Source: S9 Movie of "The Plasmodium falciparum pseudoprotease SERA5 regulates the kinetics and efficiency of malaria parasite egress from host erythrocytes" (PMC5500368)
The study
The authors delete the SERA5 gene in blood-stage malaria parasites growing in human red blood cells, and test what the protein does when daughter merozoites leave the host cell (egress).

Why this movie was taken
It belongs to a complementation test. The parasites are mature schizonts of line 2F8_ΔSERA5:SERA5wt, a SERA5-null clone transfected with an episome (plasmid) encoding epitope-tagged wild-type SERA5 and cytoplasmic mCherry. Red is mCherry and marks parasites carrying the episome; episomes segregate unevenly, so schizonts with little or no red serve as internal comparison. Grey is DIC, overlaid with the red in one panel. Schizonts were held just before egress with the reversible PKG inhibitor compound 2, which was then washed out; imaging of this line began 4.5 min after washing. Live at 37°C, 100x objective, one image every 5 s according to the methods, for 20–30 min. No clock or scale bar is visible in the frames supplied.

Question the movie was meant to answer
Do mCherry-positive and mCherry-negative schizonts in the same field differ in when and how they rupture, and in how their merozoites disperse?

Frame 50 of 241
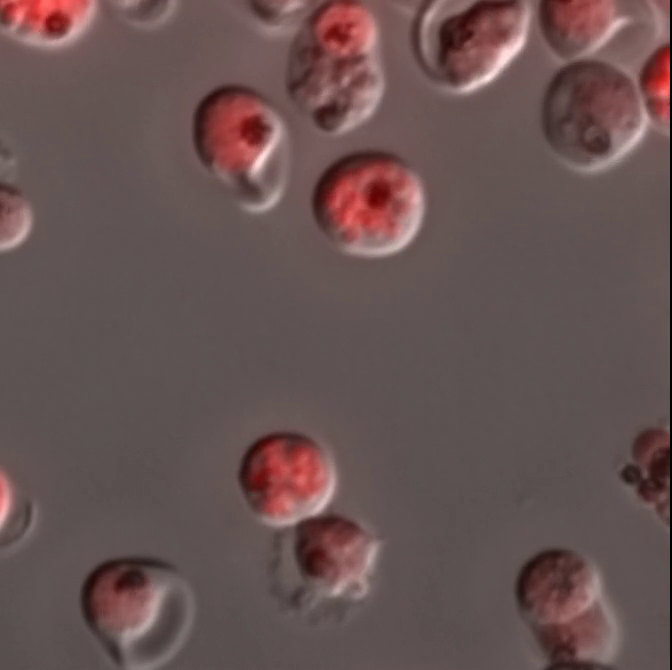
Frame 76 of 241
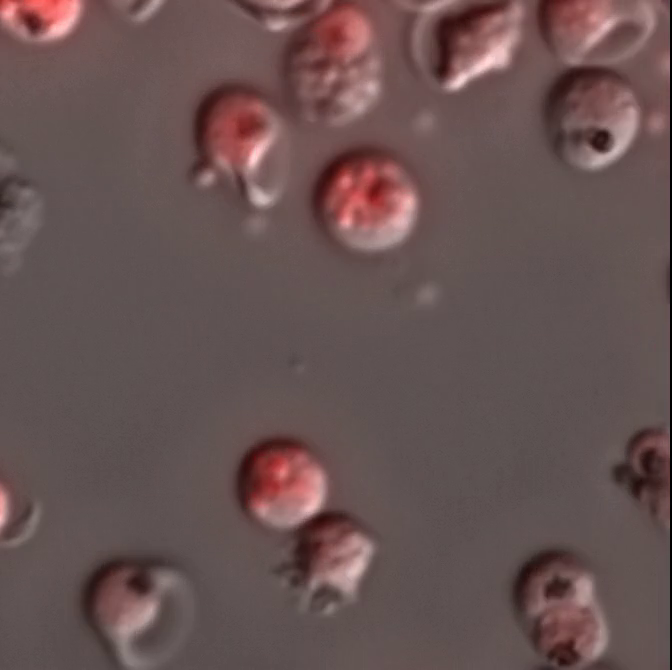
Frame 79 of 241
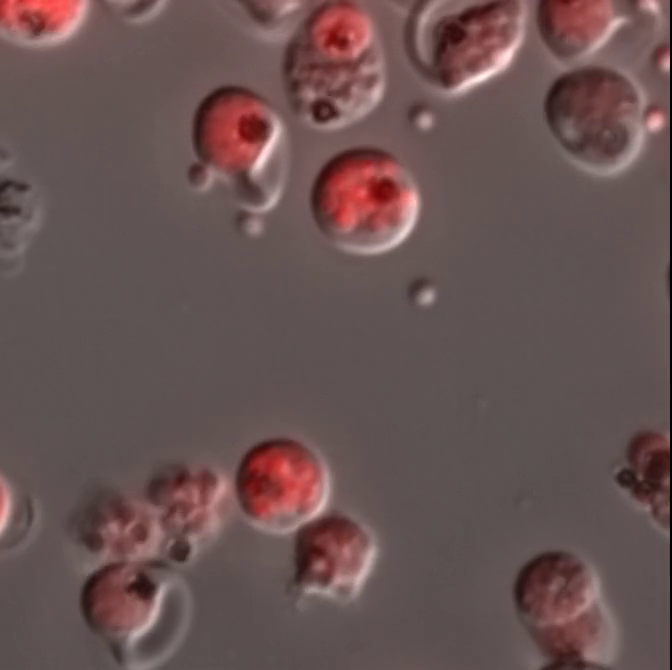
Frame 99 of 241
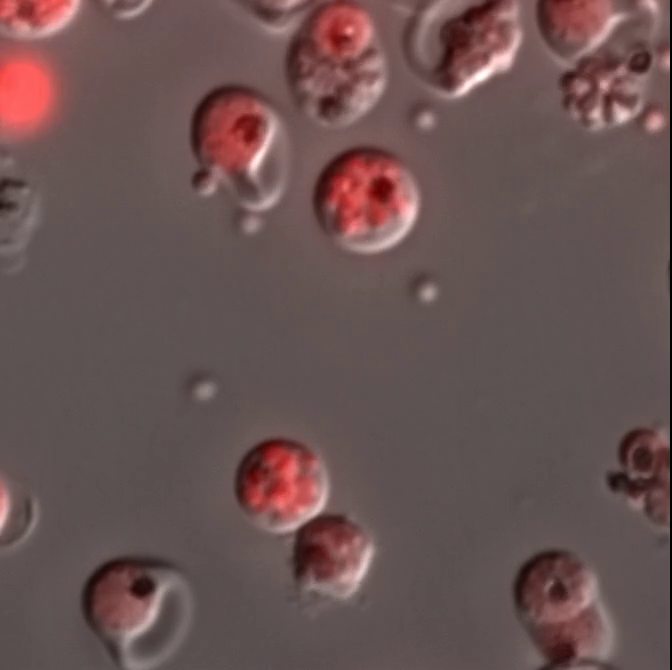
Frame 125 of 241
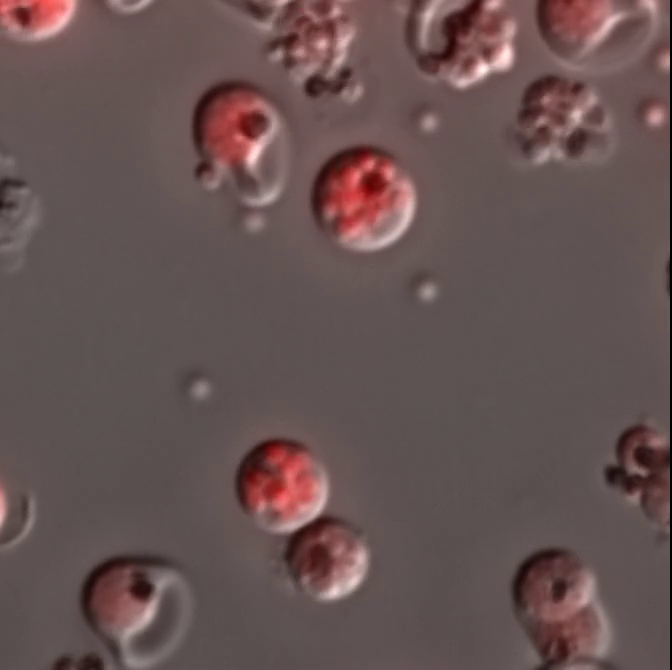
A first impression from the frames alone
Merozoites loosen in two stages inside the closed host, so the vacuole may open much later than first scored. Seen: by frame 50 the rosette is granular and rounding, but up to about frame 131 a crescent on one side of the host stays free of mCherry and the merozoite mass keeps a definite border. Between about 131 and 154 the crescent largely fills, haemozoin moves towards the centre and merozoites occupy nearly the whole round cell; it ruptures at about 175. Inference: the early change could be loosening or swelling of a vacuole that is still closed, with true vacuole rupture at 131–154. The final lag would then be only a few minutes, and the nine to ten minute rounded phase would mix two steps. Rolling of the cell is an alternative.

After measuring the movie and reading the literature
Merozoites loosen twice before one host cell bursts
In one malaria-infected red cell (1 of 2 measured in this movie) the daughter parasites loosened early, stayed nearly still for about seven minutes beside an empty strip, then became mobile and filled that strip two to three minutes before the cell burst; whether the inner vacuole opened at the first or second step cannot be read from this movie.

What decides the vacuole question is missing: no movie here carries a vacuole marker, so the time of vacuole opening is untested. What can be tested is the movement, and it holds in one of the two red schizonts measured in S9.

Early on, the red mass is compact with a sharp border. Between about frames 33 and 50 it turns coarse and spreads as the host rounds. It then pauses. For about seven minutes a strip covering 26-33% of the rim stays free of red and the merozoites barely move relative to one another. By frame 154 the strip has gone, the motion left after removing in-plane rotation and shift is three- to fourfold higher, and the arrangement is new. The cell is intact at 174 and open at 175.

Several results weaken this. Focus drops between frames 136 and 137, just as the change begins, and recovers at 154. At matched good focus the gap still goes from 0.33 to 0.00 and motion from 0.037 to 0.12-0.13, and two cells that did not rupture stay flat, but the start can only be bracketed, 1.8-3.4 minutes before rupture. The second red cell does not repeat the gap closure; its motion rises late (0.087), and its pattern also shifts near frame 138, so a shared disturbance is possible. An earlier, poorer segmentation showed no rise in red area after 153; its outline changed size there, so it is not a clean contradiction, but it is not support. Out-of-plane rolling cannot be excluded.

In other movies the full sequence was seen in none of four, though only S1 was informative. There, window 2 stays granular and still (0.01-0.05) to about frame 129 before jumping to 0.49 at 136, and windows 3 and 13 jump within about 35 seconds. A still phase is therefore probably ordinary, and a long mobile phase inside a closed host was not established elsewhere.

Studies with vacuole reporters place breach within about a minute of rounding and 6-7 minutes before release, between this cell's two steps. Since breach follows rounding so quickly, and vacuoles can already be rounded under compound 2, I lean to opening near the first step (about 45%), with opening at the second at about 30%. The source paper's sign, sudden loss of DIC contrast, is not seen before 174, and fits neither.

The paper already describes rounding and swelling followed by merozoite motility. What remains is the length of the pause in one cell.

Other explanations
(1) First reader's version: vacuole closed until about 131-154, about 30%. For: definite mass border, low then higher motion; motility is part of the source paper's sign of vacuole rupture. Against: rounding to breach would take over 6 min, against 26-54 s in reporter lines. Its 2-3 min lag to rupture is 1-2 SD below published means (SD about 217 s and 160 s, calculated from printed SEM and n), so not excluded.
(2) Vacuole opening only at or after 174, about 10%: the paper's DIC sign, sudden loss of contrast (S4 Fig, S6 Movie), is not seen in the rosette, which keeps a smooth bright rim to 174. That sign coincides with phalloidin entry, so it may mark host-membrane poration.
(3) Second step produced by out-of-plane rolling or focus, about 15%. For: coincides with the focus drop; the second cell also changes near 138. Against: persistent gap closure and motion at matched focus, control cells flat. A z-stack would be needed; not available.

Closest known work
Nearest opened: PMC11731718 (passages). Vacuole lumen and membrane reporters: rounding 106 s, breach, 369 s to release, vacuole 'progressively dismantled'. Same: ordered steps minutes before release. Differs: real vacuole markers, many cells.
PMC13183284 (opened, passages): EXP2 reporter, rounding, single-site breach within about a minute, egress 446 s later, n=74. No second loosening in the passages read.
PMC5500368: source, opened in passages.
PMC6368063, Glushakova 2018, 'Rounding precedes rupture and breakdown of vacuolar membranes minutes before malaria parasite egress': could not be opened; known from title and citation; may be closer still. PMC3541015: could not be opened.
Left as new: only the length of the still, lopsided phase in one complemented schizont.

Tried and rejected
First segmentations clipped the cell or lost its dark side; replaced by fitted circles. In a check the red-free fraction also rose after 153 (0.27 to 0.34-0.39), with the same change in mask area. Bead contrast in a check used the wrong window. Sharpness oscillates about every 7 frames, probably from video compression, so global sharpness was not used. My earlier statement that motion rose before the focus drop is withdrawn, because the lag crosses it. S3 windows mis-centred, not counted. S1: window 1 blank or nearly so; 9, 12 and 14 off-centre; 0 and 5 the same cell; timing not formally scored. S10 viewed only. Not run: rim gap at other thresholds, second-step lead times scored in S1.

